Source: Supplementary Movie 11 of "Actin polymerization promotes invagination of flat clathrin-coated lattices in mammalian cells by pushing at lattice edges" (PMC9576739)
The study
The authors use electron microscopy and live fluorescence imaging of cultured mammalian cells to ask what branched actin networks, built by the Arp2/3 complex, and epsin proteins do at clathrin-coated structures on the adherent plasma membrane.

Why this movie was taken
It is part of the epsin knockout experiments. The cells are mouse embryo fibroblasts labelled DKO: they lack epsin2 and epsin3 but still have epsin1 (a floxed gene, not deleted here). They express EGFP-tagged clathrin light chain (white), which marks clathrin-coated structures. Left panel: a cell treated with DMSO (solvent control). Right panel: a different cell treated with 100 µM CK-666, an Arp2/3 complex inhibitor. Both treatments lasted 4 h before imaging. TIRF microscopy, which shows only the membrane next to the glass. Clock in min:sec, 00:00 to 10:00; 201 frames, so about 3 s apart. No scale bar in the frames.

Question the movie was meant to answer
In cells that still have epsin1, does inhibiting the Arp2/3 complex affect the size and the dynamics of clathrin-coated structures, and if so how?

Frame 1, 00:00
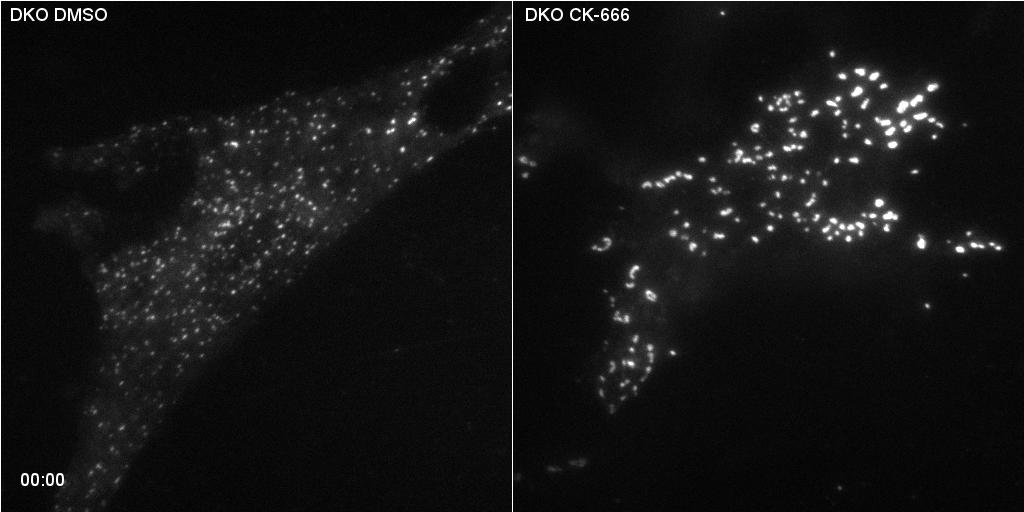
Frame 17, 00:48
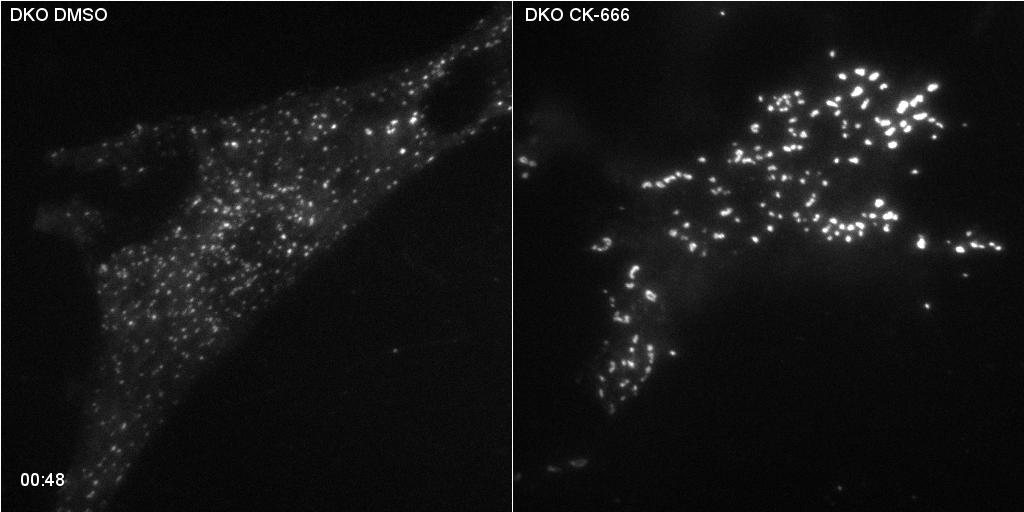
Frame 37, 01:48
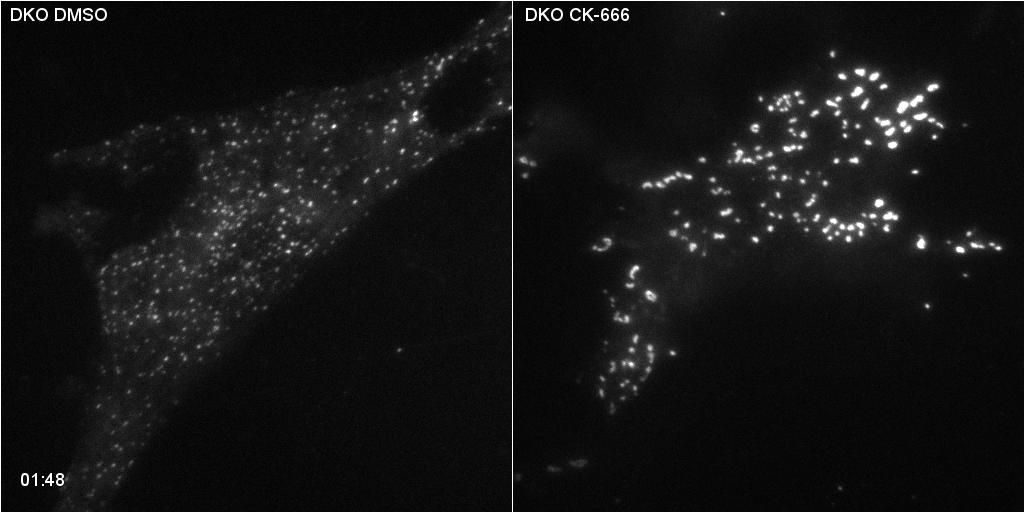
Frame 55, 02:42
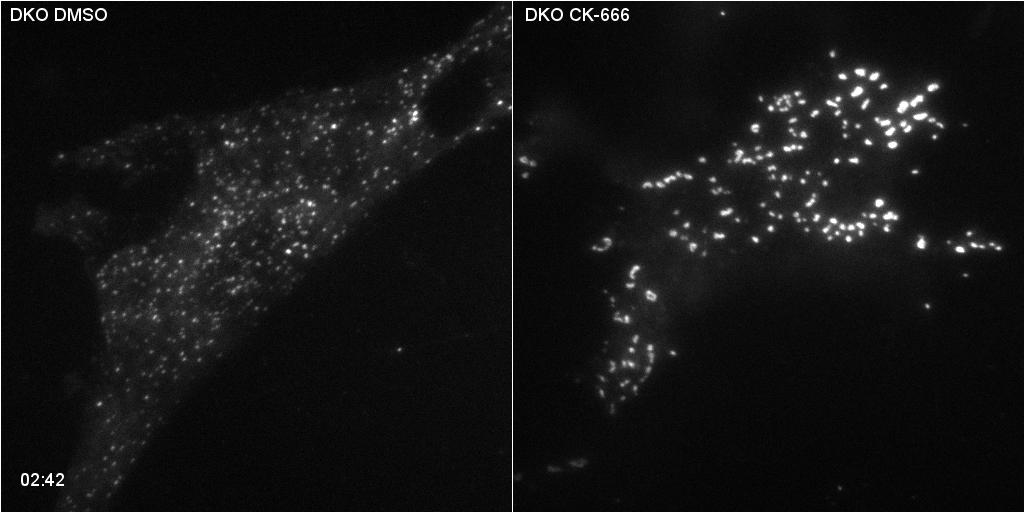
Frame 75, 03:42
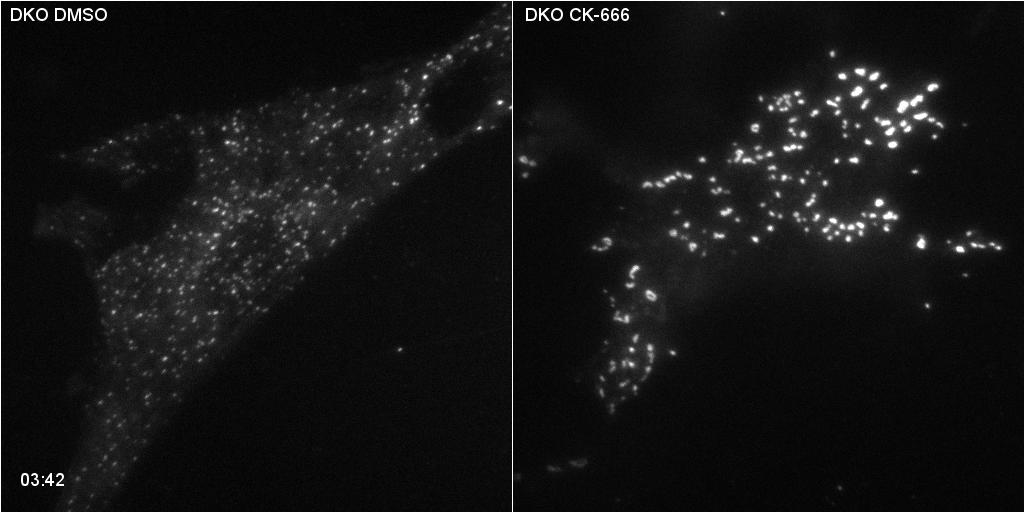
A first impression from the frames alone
New coats hardly start in the CK-666 cell: a start defect, not only a finishing defect. Seen: the wide clathrin-poor areas stay almost empty for 10 min, and only one clear new spot builds up, at the margin. The control cell keeps starting coats everywhere. Inference: if Arp2/3 inhibition blocked only bending or scission, small new coats should keep appearing in free membrane and then stall there, so the number of structures should climb. It looks flat. Initiation may therefore also be suppressed, or clathrin may preferentially join existing structures. The notes mostly favour a late block. Caveat: display scaling for very bright structures could hide coats as dim as those in the control.

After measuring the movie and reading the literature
Few new clathrin coats start under Arp2/3 inhibitor
In the one filmed double-knockout cell given the Arp2/3 inhibitor, new clathrin coats started about 30 times less often than in the one control cell, but coats also ended just as rarely, so the movie cannot tell whether starting itself is blocked or has died down after four hours of stalling.

What cannot be answered comes first: the movie starts after 4 h of CK-666, so it cannot show whether coat starts or coat completions fell first. Each condition is one cell.

Within that limit the reader's observation holds. If unfinished coats merely stalled while new ones kept starting, structures should pile up. They do not. With a strict filter the control cell started 682 coats and the CK-666 cell 10. That filter missed the one obvious new spot at the margin, so I repeated the count with a looser one that finds it: 1402 against 25, 30-fold lower by area. At a lower threshold the fall is 18-fold. Every control region started more coats than any CK-666 region. The reader's own caveat, hidden dim coats, was tested by pasting control coats into the open CK-666 membrane: 46-50 of 60 were recovered at full brightness, but only 13-19 at half. Noise outside the cells suggests similar display scaling, yet expression and gain are unknown. The membrane is nearly silent, not silent.

Coats also ended rarely: 1465 in control against 28. Starts and ends per structure fall by the same factor, about 20, and the count stays at 179 to 174. So this cell is in a whole-cycle stall. A late block with ordinary initiation is excluded for it; a primary start defect is not shown. A secondary loss, after flat coats have filled twice the usual share of membrane, is as good a reading or better. Existing coats do not grow on average, so diversion into them is not seen.

Evidence against a general rule: the U2OS movie repeats the fall (12- to 24-fold), but in the epsin triple-knockout movie CK-666 lowers starts only 1.4- to 2-fold, and that cell, with large stalled coats of its own, keeps starting new ones. Fig. 7f shows that CK-666 cells vary widely, some near control; the filmed cell looks extreme.

The paper reports stalled dynamics, and its kymographs show no visible new lines, but I found no start rate. Latrunculin A is already known to freeze plaques and reduce newly formed pits in 3T3 cells. What is left is a measured case with an Arp2/3 inhibitor, in two cells.

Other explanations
(1) Arp2/3 acts directly on initiation, about 20%. For: low starts in DKO and U2OS. Against: TKO + CK-666 keeps starting coats; one time point; no initiation marker. 
(2) Display or expression hides dim coats, about 10%. For: recall is only 13-19/60 at half brightness; gain and expression are unknown. Against: similar noise slopes; persistent structures brighter than control; same fall in U2OS, where persistent amplitudes match (43.1 and 43.0). U2OS panels have their own noise thresholds (1.78 and 1.54). 
(3) Poor attachment or altered tension of a retracted, spindly cell, about 20%. For: blurred fluorescence below the arc; Methods use a lower dose for these MEFs because of detachment in low serum. Against: open areas lie between in-focus structures; the U2OS cell is spread. 
(4) The filmed cell is an extreme one: quite possible. Fig. 7f dots for DKO + CK-666 (n=18 cells) run from about 5% to about 70% full-length tracks by eye, some within the control range; in the movie cell 150 tracks last throughout, against 184 present at the start. This limits the size of the effect, not its presence in this cell. 
(5) Diversion of clathrin into existing structures: no net growth. 64 unsaturated structures, median end/start 0.90, haze 0.92. The range is wide (10th-90th percentile 0.70-1.12), and saturated ones cannot be judged.

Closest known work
Nearest opened: PMC2731173, Saffarian 2009. Swiss 3T3 cells, latrunculin A 15 min: plaques freeze, new plaques do not form, fewer newly formed pits, pit lifetime unchanged. Same: actin loss lowers coat starts and freezes old plaques. Differs: all actin removed, short treatment, small pits stay dynamic; the same paper says BSC1 pit formation is insensitive to latrunculin. 
PMC4161027 (opened): epsin TKO cells, lower turnover counted as appearance and disappearance events, more pits. Differs: epsin loss, no CK-666. 
PMC9217951 (opened): acute CK-666 in iPSCs, small rise in lifetime; no start rate in the passages read. 
PMC5511353 (opened): N-WASP/Arp2/3 regulates plaques, not pits; no start rate in the passages read. PMC3924242 (opened): actin need in mitotic cells; no start rate in the passages read. 
Yarar 2005 is recalled from memory and was not found. 
Left as new: a measured start and end rate under an Arp2/3 inhibitor, with injected-spot recall, in one DKO and one U2OS cell.

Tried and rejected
Raw track births (23 against 2.8 per 10^4 px per min, 8-fold) include broken tracks of bright structures, so they were not used as the main number. The strict filter alone was dropped as sole evidence because it missed the one visible new spot. Noise slope inside the DMSO cell was not used (moving coats inflate it). Absolute grey was not compared between DKO and TKO movies (different scaling). The earlier use of the TKO result as support for an epsin1 role was withdrawn: one cell, and TKO control starts are themselves low.

